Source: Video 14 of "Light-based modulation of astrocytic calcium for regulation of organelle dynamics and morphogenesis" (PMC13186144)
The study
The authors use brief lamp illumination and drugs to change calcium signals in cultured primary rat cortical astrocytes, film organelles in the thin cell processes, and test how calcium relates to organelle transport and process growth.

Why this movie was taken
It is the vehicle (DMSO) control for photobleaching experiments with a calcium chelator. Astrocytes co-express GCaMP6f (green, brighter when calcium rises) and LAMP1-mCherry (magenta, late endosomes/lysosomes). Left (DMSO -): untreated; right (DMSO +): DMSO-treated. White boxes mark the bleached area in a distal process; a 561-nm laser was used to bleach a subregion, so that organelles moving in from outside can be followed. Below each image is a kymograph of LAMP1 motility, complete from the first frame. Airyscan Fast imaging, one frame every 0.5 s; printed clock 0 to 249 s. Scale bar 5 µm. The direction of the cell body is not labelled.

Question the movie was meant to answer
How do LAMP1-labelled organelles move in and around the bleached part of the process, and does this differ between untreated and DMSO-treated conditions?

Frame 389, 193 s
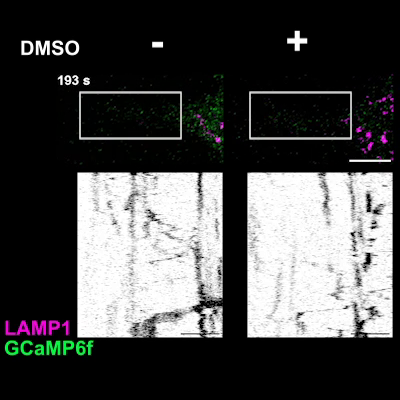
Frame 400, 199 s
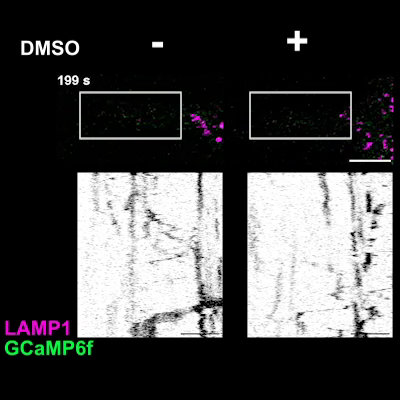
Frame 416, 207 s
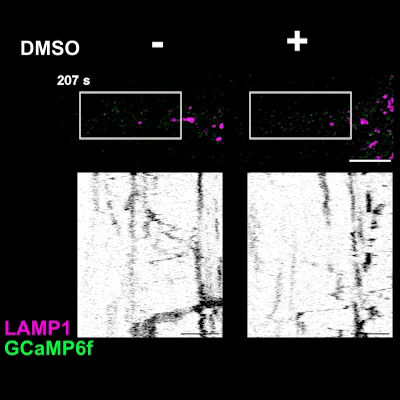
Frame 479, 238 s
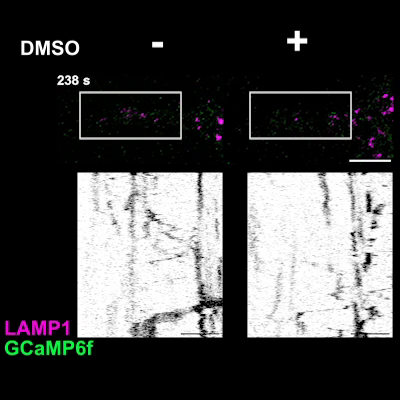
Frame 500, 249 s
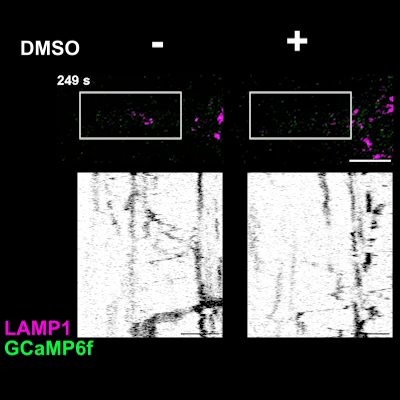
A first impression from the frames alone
LAMP1 organelles enter as a cohesive convoy that advances, stalls, regroups and partly retreats. Seen: a row of LAMP1 bodies outside the border sends in a thin-stranded tip from about 203 s. The whole file follows at about 0.4 µm/s, stays about 3 to 4 µm long, stalls at 217 to 225 s while its rear catches up, reaches about 7 µm, then loosens and its rear slips back by 249 s. Its beaded look late on, and the contrast with the single-organelle entry at 121 s, suggest several linked organelles rather than independent runs. Known: lysosomes can form tubules and can be hitched to each other or to ER. Inference: a linked train could refill a thin astrocyte process in one delivery. A tubule that beads or breaks up is the main alternative.

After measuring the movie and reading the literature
A long lysosome-marked strand slides into astrocyte process
In one untreated rat astrocyte, a 3–4 µm strand of lysosome-marker signal slid from the cell-body side into a thin process, paused, went deeper and partly came apart; the movie cannot tell whether it was one stretched organelle or a tight row of small ones.

Two limits come first. No available test separates one tubule from a tight chain, and the event was seen once, in one of two panels of this movie.

The first reader's description holds. In the untreated astrocyte an oblique LAMP1 bar, 3.2–3.7 µm long, lies at the neck (frames 389–404). A thin strand leads from it across the border near frame 407 and the rest follows. The tip covers 4.4 µm in 12 s, creeps while the rear is still, waits while the rear closes up, reaches 7.9 µm inside, and the rear then slips back about 1 µm. In the same box no LAMP1 object reached 2 µm in 65 earlier windows; during entry 10 of 15 did. The DMSO panel gave 0 of 80.

What it is remains open. For one tubule: near-constant length through entry, a smooth bent line in averaged images, and width at the display limit. Gaps in single frames are no commoner than in single stationary spots of similar brightness. Against it: a single object in only 10 of 25 single frames; intensity lumps that repeat in the stall (0.58, against –0.09±0.17 for a simulated uniform line); and front-rear step correlation of only 0.46 over nine steps. The same length measure also joins rows of visibly compact bodies in Video 15 untreated, 9 of 80 windows, so connection alone proves little. I put a lumpy tubule at about 48% and a tight chain at about 40%. Early splits rejoin, so fission is not shown.

A calcium rise at frame 389 coincides with brightening of the bar, but a stationary spot and the neck body brighten too, and the larger rise at 173 has no strand entry: one of two. Cause is untested.

Elsewhere, Video 15 untreated is a partial likeness, its BAPTA panel gives 0 of 80 windows of 3 µm, and Video 18 could not be measured. One cell per condition says nothing about calcium dependence.

Fig. 6C plots the event as a thick oblique band, and the passages read do not comment on it. Fig. S3 shows LAMP1 kymographs without naming strands. The nearest paper opened, PMC10621996, has travelling LAMP1 tubules in fibroblasts; PMC12459091 has lysosomal tubules in LRRK2-expressing, damaged astrocytes. What is left as new is one entry of a long LAMP1 strand to a resting astrocyte process. Bleaching one end of such a strand would decide.

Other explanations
1. Tight chain of touching or tethered small lysosomes, about 40%. For: repeatable lumps; several objects in most single frames; separations in some late averages; V15 rows of compact bodies. Against: smooth bent line in averages; gaps explained by dimness. In the simulation static beads 0.9 µm apart (0.89±0.03) do not fit; closer or jittering beads do.
2. Independent organelles on one track, about 8%. For: front-rear step correlation only 0.46 (n=9). Against: near-constant length, shared stall, renewed advance; no object of 2 µm in 65 earlier windows.
3. Passive shift or focus, about 4%. For: at frames 389–390 the bar, the neck body and a stationary spot brighten together; V15 has a step at 350. Against: the strand goes 8 µm while the spot and neck body stay.
4. Calcium trigger, timing only: 1 of 2 rises (389, not the larger one at 173) is followed by strand entry; a possible focus step confounds 389.

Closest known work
Nearest: PMC10621996 (passages opened): LAMP1-mCherry tubular lysosomes in fibroblasts, faster than round ones, moving along the ER. Same: travelling LAMP1 tubules. Left as new: entry of a long strand to a thin astrocyte process, if it is a tubule.
PMC12459091 (passages opened): LRRK2/JIP4/RILPL1 lysosomal tubules extend and retract, including in primary mouse astrocytes. Differs: LRRK2 overexpression and membrane damage.
PMC10203878 (passages opened): StARD9 tubules project from stationary lysosomes; the tubule grows from a fixed body.
PMC8302662 (passages opened): lysosome fission near the axon entrance precedes entry; neuron.
PMC3423045 (passages opened): mobility of dextran/LAMP1 vesicles in astrocytes.
PMC11188082 (not opened): preprint of PMC12459091.

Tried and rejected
Dropped from the first version: absence of 3 µm objects in other movies (V15 untreated has 9 of 80 windows); connection in averages as evidence for one membrane; 'noise explains the beading' from a simulation tuned to the data (replaced by the stationary-spot control); break-up as probable fission (early splits rejoin). Calcium trigger rejected as 1 of 2. Wrong-row brightness test replaced by a check. V15 lengths in checks invalid (box line), redone; V18 lengths invalid (implausible 6–19 µm objects in every window). Intensity budget not used (saturation).

